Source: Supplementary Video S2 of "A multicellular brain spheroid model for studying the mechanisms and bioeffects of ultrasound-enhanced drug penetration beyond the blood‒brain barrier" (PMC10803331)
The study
The authors build 3D human brain spheroids from stem-cell-derived neurons and astrocytes plus primary brain microvascular endothelial cells, pericytes and microglia, with endothelial cells and pericytes at the surface. They use them to study ultrasound-targeted microbubble cavitation (UTMC), in which gas-filled lipid microbubbles oscillate in an ultrasound field.

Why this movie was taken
To check the live-imaging ultrasound setup. A living spheroid sits under a coverslip in a glass-bottom dish, in medium with microbubbles and 120 µM propidium iodide (PI, red, labelled in the frame). PI does not cross intact cell membranes; inside a cell it labels the nucleus. The view is of cells on the spheroid surface; some cells may be out of focus because the surface is curved. Ultrasound: 1 MHz, 250 kPa peak negative pressure, 10 µs pulses every 10 ms, for 10 s. White arrows were added by the authors. Single panel, 240 frames; no clock or scale bar is visible, and the frame interval and ultrasound start are not stated for this movie.

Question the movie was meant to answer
Does PI signal in surface cells change with UTMC, and if so, when and where?

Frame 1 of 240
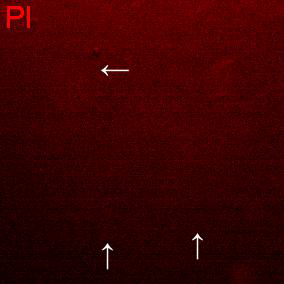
The surface cells of this brain spheroid still appear to be keeping propidium iodide (PI) out: dye in the medium gives a diffuse haze, and no distinct bright nucleus stands out, even beside the three arrows. The spheroid's outer layer consists of brain endothelial cells and pericytes, over a core containing neurons and astrocytes. An intact lipid bilayer blocks PI because the dye is doubly charged and too polar to cross it. PI fluoresces weakly in water but many times more strongly once it intercalates into DNA or RNA, so a cell whose membrane opens should reveal itself from within.

The experiment asks whether microbubbles can make such openings. In other cell systems, bubbles oscillating close to a membrane push, pull and shear it, opening pores that may reseal within seconds to minutes or may persist and kill the cell. Uptake should therefore be patchy, restricted to cells with a bubble nearby.

The haze is uneven, probably because the curved surface and the illumination vary the depth of dye sampled. A small dark spot near the upper arrow could be a gas bubble displacing dye, but this channel cannot identify it. A few faint, diffuse patches might be out-of-focus cells already holding some PI. The frame therefore serves as the baseline.

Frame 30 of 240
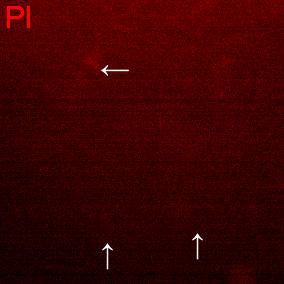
A cell beside the upper arrow has probably lost its membrane barrier and begun taking up PI: staining starts at about frames 13–14, is visible as a faint patch by about frame 20 and climbs steadily through frame 30. The dark spot bordering that patch is present through frame 9 and gone at frame 10, so its loss comes only a few frames before the first detectable signal. That order fits a microbubble that opened the membrane and was then destroyed or pushed away, which strengthens the earlier bubble guess. A second, much fainter dark spot, off to one side beyond the lower right arrow, fades at almost the same time, as if ultrasound began around then. A focus shift is less likely, because the faint patches present near the top at baseline keep their brightness, but the ultrasound start is not marked.

The gradual rise is what entry through a limited opening would give, as PI diffuses in and binds RNA in the cytoplasm and then DNA. The glow is still diffuse, without a clear nuclear outline.

Cells beyond the two lower arrows are also beginning to stain, though too weakly to see in a single frame: averaged over frames 21–30, a small glow stands above the haze beyond the lower right arrow and a broader, fainter one beyond the lower left. The response is therefore local but not confined to one cell.

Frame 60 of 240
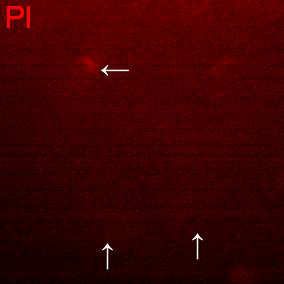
The cell beside the upper arrow keeps accumulating PI, so its membrane has probably not fully resealed. Its signal nearly triples between frames 30 and 60 with no plateau, while the surrounding haze barely rises. Dye that has already entered could also add to the rise as it moves from weaker cytoplasmic sites onto nucleic acids, so brightness alone does not prove that the pore is still open. Resealing or saturated binding should each flatten the curve.

The glow has condensed into a short, oblique patch with a dimmer fringe, close to where the dark spot had been. This could be PI gathering on an elongated nucleus, as in a flattened endothelial cell or pericyte, or only the first-stained part of a larger compartment; the edge is too soft to separate nucleus from cytoplasm.

Beyond each lower arrow a broad, dim glow keeps building, still hard to see in single frames but well above anything in the surface between the sites when frames are averaged. Its breadth suggests cells lying out of focus on the curved surface. The faint patches present from the start gain nothing, so a focus shift across the whole field is a less likely explanation. Uptake is patchy, at three separate places.

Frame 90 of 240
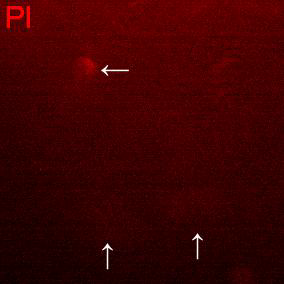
PI is now spreading through more of the injured cell beside the upper arrow, rather than only intensifying where it first appeared. Between frames 60 and 90 the oblique patch widens into a rounded glow, brightest along the edge that bordered the dark spot and fading away from it. That edge stays sharp and in place while staining extends from it. The gradient would fit dye entering near the bright edge and being slowed by binding to nucleic acids as it diffuses inward; unbound, so small a molecule should cross a cell within seconds. In HeLa cells injured by a single bubble, PI likewise enters beside the bubble and then spreads through the rest of the cell over about three minutes [PMC5832802]. A nucleus lying to one side, or cell swelling after membrane injury, could look similar. The rounder outline weakens my earlier elongated-nucleus reading: the oblique patch may have been just the first-stained part.

Beyond the two lower arrows the broad glows continue to strengthen and are beginning to show in single frames by 80–90. Uptake there, probably in out-of-focus cells, now looks real rather than flicker.

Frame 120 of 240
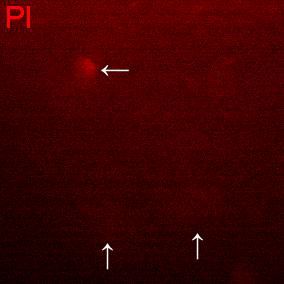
The injured cell beside the upper arrow is still filling with PI, at a somewhat slower pace. Its peak brightens only slightly between frames 90 and 120, while signal extends down the side nearest the arrow and inward, so the bright crescent becomes a fuller patch. The dimmer interior is therefore catching up, as expected if PI occupies the binding sites near its entry point first and then reaches free nucleic acid deeper in. The slowing could mean that the pore is narrowing or that nearby sites are approaching saturation; redistribution of dye already inside could produce the same filling even after resealing. The cell keeps its bound dye, so this signal alone cannot reveal whether it survives.

Beyond both lower arrows the broad glows gain further, each by roughly a fifth over the interval, while the surface between them does not. That makes PI uptake by cells lying out of focus there probable at both places.

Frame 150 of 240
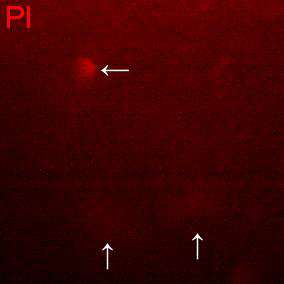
The injured cell beside the upper arrow is still gaining PI signal, now mostly within a stable outline. Between frames 120 and 150 its dimmer side, away from the arrow, fills in and the rounded border there becomes clearer, while the peak rises only modestly. Signal that builds inside a fixed boundary suggests dye being held in one compartment, probably the nucleus, where DNA offers dense binding sites. My earlier description of PI spreading through the cell may therefore have been a nucleus filling from one side, although without a membrane or nuclear marker a small rounded cell remains possible. The continued gain, almost as fast as in the previous interval, fits either a lingering leak or PI already inside moving onto DNA.

Beyond the lower right arrow the glow brightens further and tightens toward a rounder centre, as an out-of-focus nucleus collecting dye would. Beyond the lower left arrow a broader, more even glow also gains, so uptake there is probable too. The injury thus involves separate sites, with the intervening surface showing no comparable uptake.

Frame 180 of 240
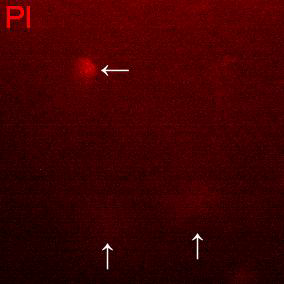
The injured cell beside the upper arrow is staining more evenly and still gaining PI. Between frames 150 and 180 its bright zone broadens from the side nearest the arrow across most of the same rounded outline, and the compartment as a whole brightens by about 14%, no slower than in the previous interval. The side that was bright first gains little while the far side gains most. This is what a nucleus would show as DNA sites near the entry side fill and dye reaches those farther in. A dimmer skirt along the cell's lower side is also brightening. It may be cytoplasm with PI on RNA, which favours the nucleus reading, but it rises in step with the compartment beside it, so part of the stained nucleus lying out of focus could look the same. A rise this steady suggests that dye is still entering, although PI moving onto better binding sites could contribute.

Both broad glows beyond the lower arrows keep strengthening, the right one more than the left, so weak uptake by out-of-focus cells is now likely at both. No new site appears, so damage has not visibly spread to neighbouring cells.

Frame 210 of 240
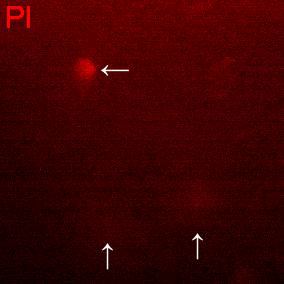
The injured cell beside the upper arrow goes on accumulating PI in a stable, rounded compartment. From frame 180 to 210 the whole compartment brightens by about another 12%, its peak included, while the outline hardly grows. The dimmer side gains most and the brightest point now sits nearer the centre, so the early gradient is fading as it should if dye entered at one edge and filled the binding sites progressively; a fixed gradient from denser chromatin or a tilted nucleus would not have levelled out this way. A fixed outline with a dim skirt below it still fits a stained nucleus with some cytoplasmic PI. In HeLa cells, PI signal levels off once the membrane recovers its barrier [PMC5832802]; this cell has not levelled off, so its membrane probably still leaks, although slow transfer of internal dye onto DNA is not excluded.

Beyond the lower right arrow the glow gains a little more, whereas beyond the lower left arrow it now barely rises. Both remain clearly above the surrounding surface. No additional cell begins staining, so the visible injury remains confined to these three places.

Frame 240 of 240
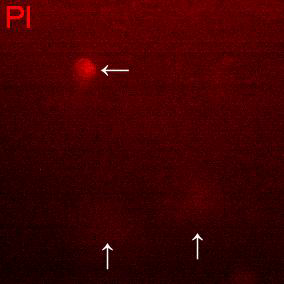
The injured cell beside the upper arrow ends the movie still gaining PI, without having reached a plateau. From frame 210 to 240 its compartment, probably the nucleus, brightens by roughly another 9% within the same outline, the skirt below remains, and the once dimmer side comes almost level with the side that stained first. Dye is still plentiful in the medium, so the continuing rise probably means that the membrane had not fully resealed, with binding sites still free; internal dye moving onto DNA could account for part of it. PI alone cannot separate these, or recovery from death.

The broad glows beyond the two lower arrows now change little, but both stand clearly above the surface around them, the right one brighter and more compact. They are best read as nuclei of out-of-focus cells that took up PI. Their flattening could reflect resealing or filled binding sites.

Over the movie, then, PI uptake began early at three separate places, rose fastest at first and afterwards continued more slowly, with no comparable staining between them. That patchiness, and a dark spot lost from the edge of the brightest cell just before it stained, fit injury by individual microbubbles, although without a marked ultrasound start the movie alone cannot prove the cause.

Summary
Surface endothelial cells and pericytes keep PI out while their membranes are intact. Once a membrane opens, PI enters and brightens on binding RNA and DNA, so the signal reports accumulated entry and binding rather than the state of the pore directly. At frame 1 no distinct nucleus is stained. A dark spot, possibly a microbubble, lies near the upper arrow through frame 9 and is gone at frame 10. PI staining starts beside its position at about frames 13–14, forms an oblique patch by frame 60, then widens into a rounded compartment by frames 90–120, probably a nucleus filling from the edge that bordered the spot. Staining is almost even by frame 240. The gain is fastest before frame 60 and slower but nearly steady from about frame 90, with no plateau. Broad, weaker glows beyond both lower arrows have begun by frames 21–30, show in single frames from about 80–90, and slow late. They are probably nuclei of out-of-focus cells. The surface between these sites shows no comparable uptake. Frame interval is unknown, so rates per second cannot be given.

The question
Partly answered. PI signal in surface cells does change, at the three places the arrows mark: clearly in one cell beside the upper arrow (frames 1, 60, 120, 240), weakly but measurably beyond both lower arrows (averaged frames 21–30 onward, best seen at frame 240). All three start within the first 30 frames. The increase is local, and patches present near the top from the start keep their brightness, so neither a general dye rise nor a focus shift explains it. The near-simultaneous loss of two dark spots just before frame 10 suggests that ultrasound began about then. The movie does not show that UTMC caused the uptake: ultrasound start is unmarked, no microbubble or no-ultrasound control is shown, and the timing cannot be converted to seconds after exposure.

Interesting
1. The dark spot vanishes between frames 9 and 10, three to four frames before PI appears beside it. A cavitating bubble probably injured that cell; confidence is moderate, because the spot is not identified as a bubble. Fluorescent bubbles, fast brightfield imaging and a recorded ultrasound trigger would test it.

2. PI staining spreads from the edge that bordered the spot, and the far side catches up, from about a fifth of the near side's gain at frame 60 to almost equal at frame 240. Entry at that edge, with dye slowed by binding, explains this better than fixed differences in chromatin or tilt. HeLa cells likewise fill from the side of the bubble [PMC5832802]. A membrane label, a live DNA dye and confocal stacks would separate nuclear filling from spread through a whole small cell.

3. The brightest cell is still gaining PI at frame 240. PI levels off when a membrane reseals [PMC5832802], so this one probably still leaks, though transfer of internal dye onto DNA could contribute. The lower glows slow late, which could mean resealing or filled sites. Adding a second impermeant dye late would test whether each membrane is open. Calcium-free medium would test repair, since perforated cells fail to reseal without external calcium [PMC9031838], and a later viability assay would show each cell's fate.

